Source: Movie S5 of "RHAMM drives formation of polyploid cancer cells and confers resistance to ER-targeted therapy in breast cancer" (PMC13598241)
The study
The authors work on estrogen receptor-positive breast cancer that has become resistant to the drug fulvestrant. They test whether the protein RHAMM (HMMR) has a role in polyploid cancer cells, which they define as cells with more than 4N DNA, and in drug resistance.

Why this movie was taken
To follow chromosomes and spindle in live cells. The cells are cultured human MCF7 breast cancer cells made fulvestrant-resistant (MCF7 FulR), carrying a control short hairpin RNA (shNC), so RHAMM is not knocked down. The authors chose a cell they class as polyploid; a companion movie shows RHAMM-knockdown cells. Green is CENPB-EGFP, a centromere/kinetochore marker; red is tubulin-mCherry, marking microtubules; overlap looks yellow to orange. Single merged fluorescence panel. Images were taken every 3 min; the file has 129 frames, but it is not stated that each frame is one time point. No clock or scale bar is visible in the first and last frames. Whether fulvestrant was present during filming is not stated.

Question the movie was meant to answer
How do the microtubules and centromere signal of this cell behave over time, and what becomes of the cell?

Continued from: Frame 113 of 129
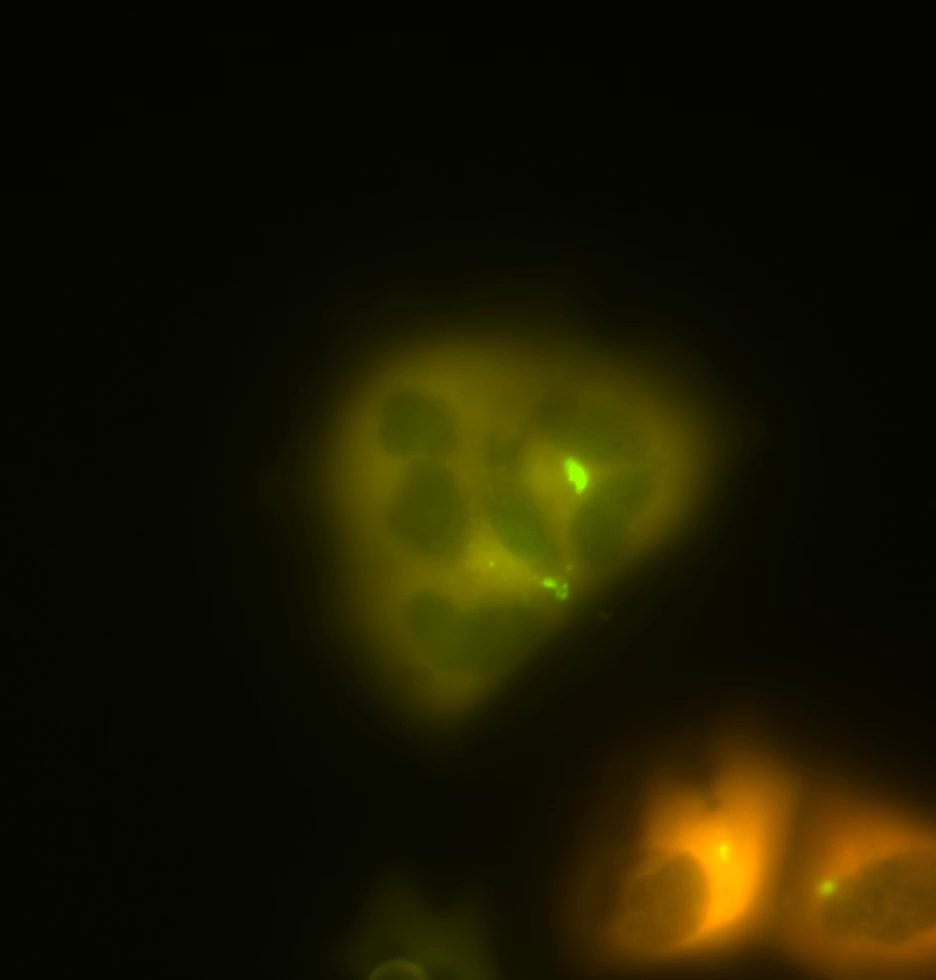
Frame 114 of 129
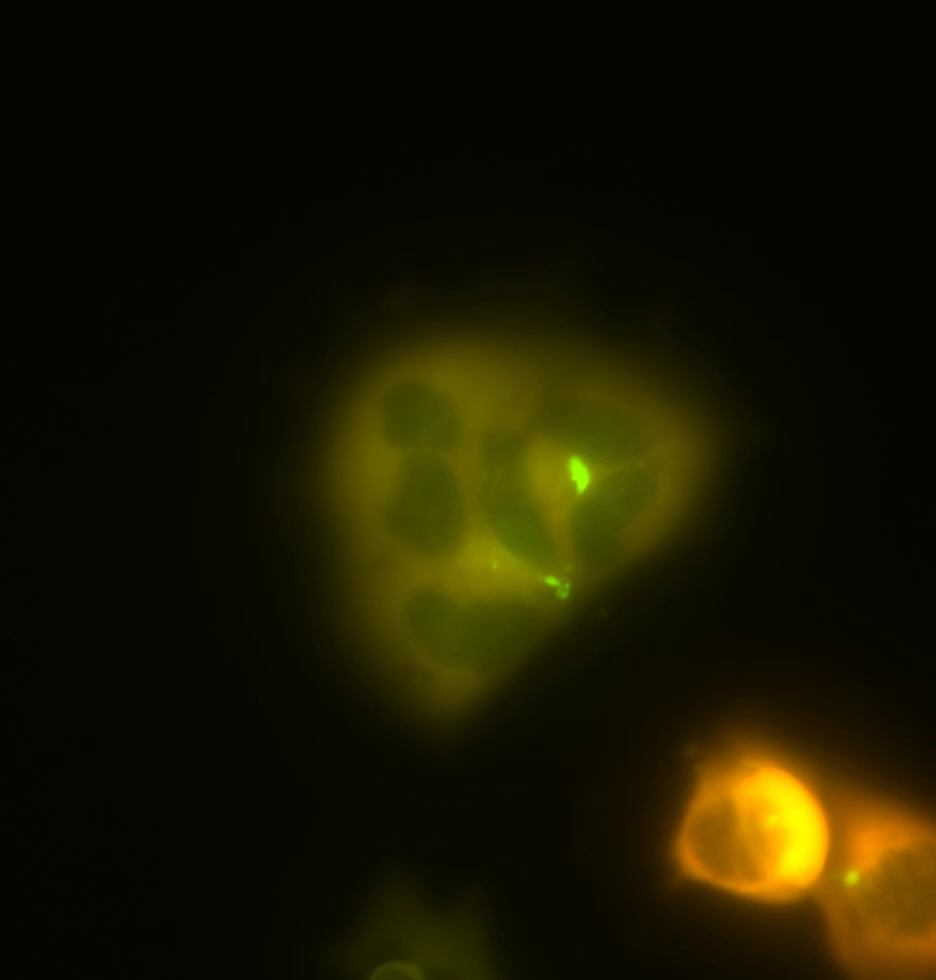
A neighbouring cell, not the multinucleated one, now contracts: in one step it pulls in its spread cytoplasm and rounds up, keeping a few short corners where adhesions probably still hold. Both reporters brighten in a thick crescent on one side of its nucleus, as expected when the same cytoplasm piles into a taller cell. A large tubulin-poor region persists, so its nuclear envelope is probably still intact, and its CENPB-EGFP focus remains outside the darkest part. The abrupt, lopsided start resembles how the main cell began. Early mitotic rounding is plausible, but detachment or stress would look the same, and no spindle is resolved.

The main cell stays flat and undivided, with its nuclei and CENPB-EGFP clump almost in place, so the contraction is not shared across the field. Its central compartment now looks continuous with the small body above it, which favours a nuclear lobe over the micronucleus I suggested, though a slight focus change could join them.

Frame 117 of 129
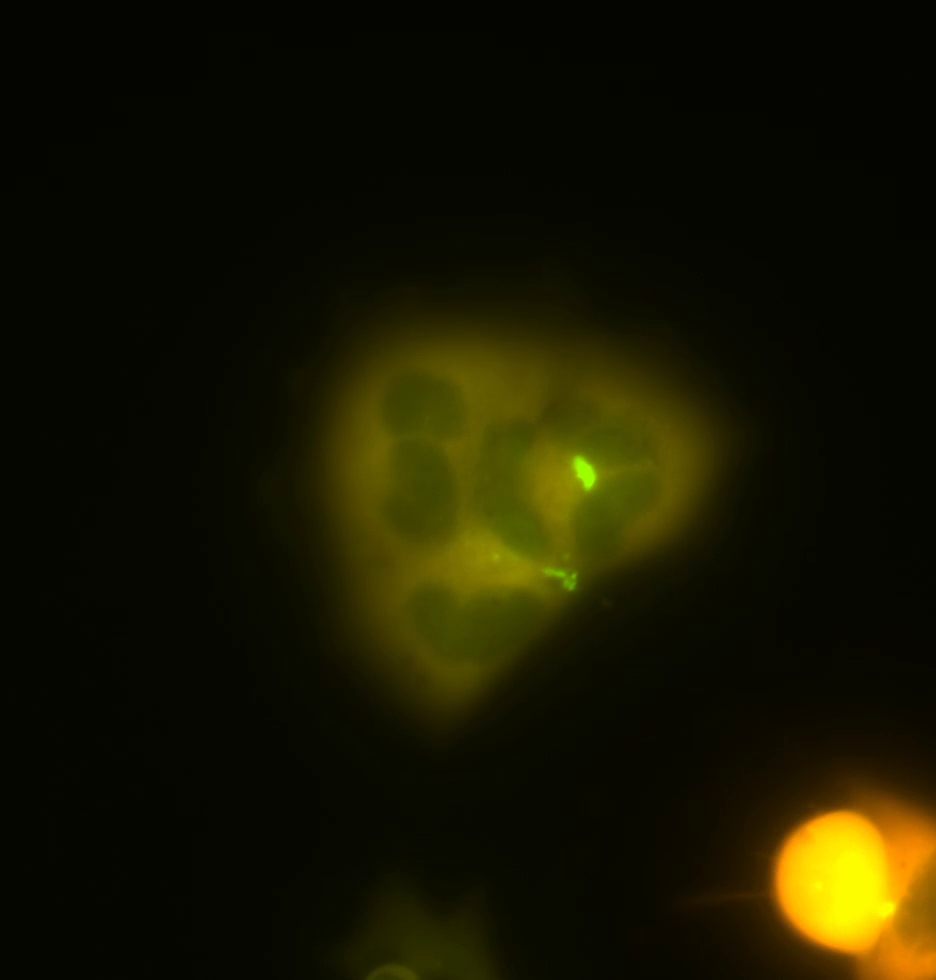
The neighbouring cell finishes rounding, in the same order as the main cell did. It loses its corners in one step and becomes a smooth oval, then shortens toward a sphere while sliding against the adjoining cell. A thin process trails from the flank it left, probably a retraction fibre still tied to an old adhesion. Such fibres are common in mitotic rounding, but simple detachment can leave them too.

Its tubulin-poor nuclear region is only a faint patch by frame 115 and is gone by 117. Nuclear envelope breakdown could let tubulin in, but thickening cytoplasm could equally hide an intact nucleus. A small CENPB-EGFP focus stays visible, and no spindle is resolved. Smooth rounding without blebs makes mitotic entry somewhat more plausible.

The main cell stays flat and undivided. Its nuclei shift only slightly, with notched outlines that suggest lobes or closely pressed nuclei, and its CENPB-EGFP clump and granules remain outside them. This stability fits a return to interphase.

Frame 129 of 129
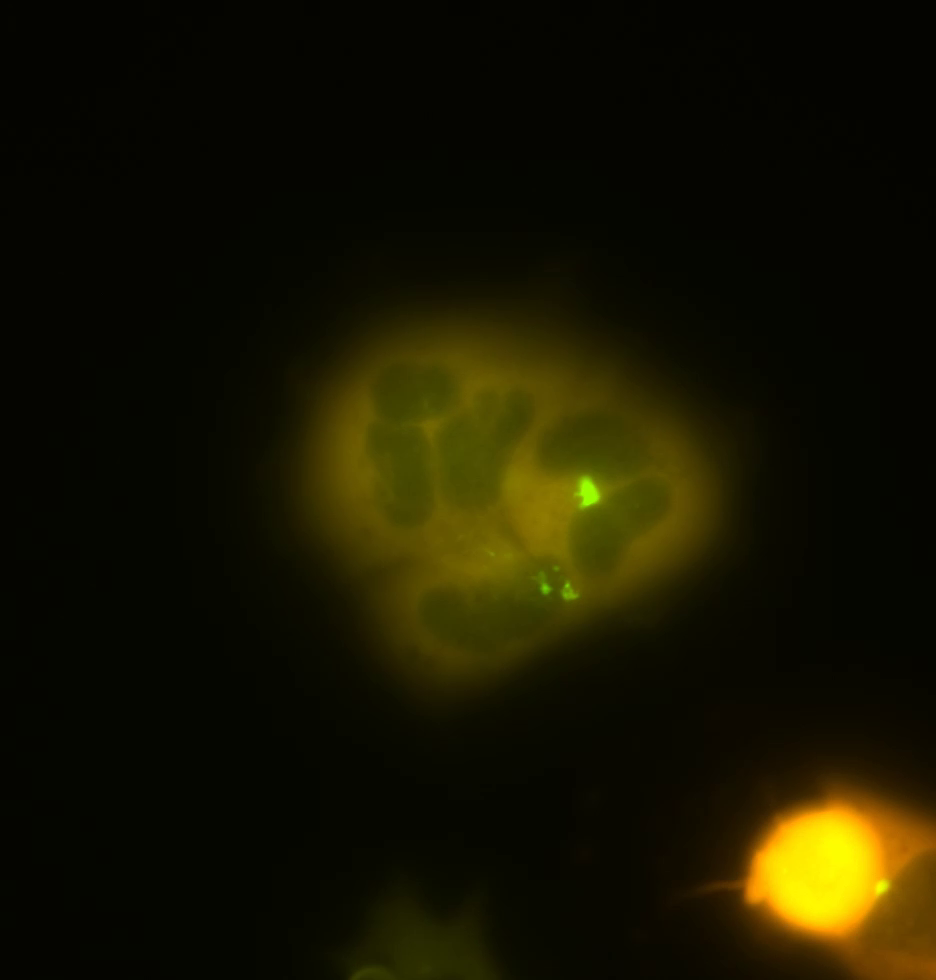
The main cell ends the movie alive and flattened, with about six nuclei or nuclear lobes, and it may be parting into two or three multinucleated territories. Multipolar mitosis with incomplete, or slowly completing, cytokinesis explains this most simply. From about frame 125 a notch and a dim band form above the lower nucleus, and the band deepens until tubulin-mCherry dips by almost a fifth across it at 129. A second thin, dim line runs from the granules toward the side of the central nucleus, with clearly brighter cytoplasm on the clump's side. Such a sharp step is expected where two cells meet. Together the lines would set apart the lower nucleus, the two nuclei beside the clump, and the remaining three, much as three clear lobes formed earlier. Thin folds between bulging nuclei could still look like this, and no gap opens.

The nuclei continue to rearrange: the central one shifts toward the pair farthest from the neighbours and shows lobes, while the two on the outer flank separate more clearly. The CENPB-EGFP granules spread around a small tubulin-poor body beside the lower nucleus, perhaps a micronucleus or vacuole, while the clump persists.

The rounded neighbour does not divide. It briefly extends a finger-like protrusion at frame 127, leaving a bulge by 129; a bleb is likely, and mitosis remains unproven. Saturation hid the main cell's spindle, so multipolarity is inferred from its lobes.

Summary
This polyploid MCF7 FulR cell most likely attempted a multipolar division and returned to interphase as a multinucleated mass; whether that is one cell or a few closely joined daughters is not settled. Times assume one frame per 3 min. It began with about four tubulin-excluding nuclei or lobes. Its cortex contracted and released adhesions, rounding the cell by frame 22 (about 1 h). The last visible nuclear compartment disappeared around frame 25, consistent with nuclear envelope breakdown, though thickened cytoplasm could have hidden it. The cell stayed round for about two hours. Around frames 65–68 (3.2–3.4 h), its cortex pinched it abruptly into at least three lobes, probably by actomyosin furrows between several spindle poles. The lobes drew together by frame 72 (about 3.6 h), through failed cytokinesis or packing of daughters. As the mass respread, about six tubulin-excluding compartments appeared, probably nuclei re-formed around scattered chromosome groups. It remained alive and flattened at frame 129 (6.4 h), when dim, border-like lines were forming between groups of nuclei.

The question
Partly. The cell rounds (frame 22), cleaves into lobes (68), re-merges in outline (72) and respreads with about six nuclei or lobes (91, 129), without dying or visibly separating. Two late lines, from about frame 125, would mark off three groups of nuclei, so partial or delayed division is a real possibility. Tubulin-mCherry reports cytoplasm and nuclear exclusion well, but saturation hides any spindle from frame 22 until respreading, so pole number is inferred from the lobes. CENPB-EGFP shows faint intranuclear specks but mainly marks extranuclear clumps, so kinetochore attachment and segregation cannot be read. The two-hour rounding is not clearly a delay: a bipolar cell in the RHAMM-knockdown companion movie stays round for a similar number of frames. One control cell cannot show what RHAMM does.

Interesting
First, CENPB-EGFP clumps lie outside the nuclei before and after rounding, and a neighbour has a similar focus. In the knockdown companion movie the same reporter marks many specks inside nuclei, so these clumps are unlikely to be normal centromeres. They may be aggregated reporter, perhaps gathered near centrosomes; I am moderately sure. Staining for CENP-A, pericentrin and p62, with DNA dye, would test this, as would a lower-expressing line, since overexpression might itself disturb division.

Second, deep lobes re-merge within about 12 min, yet border-like lines appear almost three hours later. Furrows may have regressed, or daughters may have stayed pressed together and begun to part; another polyploid control cell, in a companion movie, goes from lobes to one spread mass to separate daughters. The merging of outlines is clear, the cause a guess. A membrane marker with labelled myosin II, anillin and DNA, imaged in three dimensions at lower exposure and for longer, would decide.

Third, the final nuclei are strongly lobed and more numerous than those seen initially. Chromosome groups may have re-formed envelopes separately or fused incompletely; confidence is low to moderate because overlap hid the starting count. In heat-stressed MCF-7 cells, polyploid cells formed by failed cytokinesis divide multipolarly more often than bipolarly [PMC6721694], so such a cell may repeat this pattern. Lamin and DNA imaging, centromere counts per nucleus and longer tracking would test whether this nuclear architecture persists and affects survival.

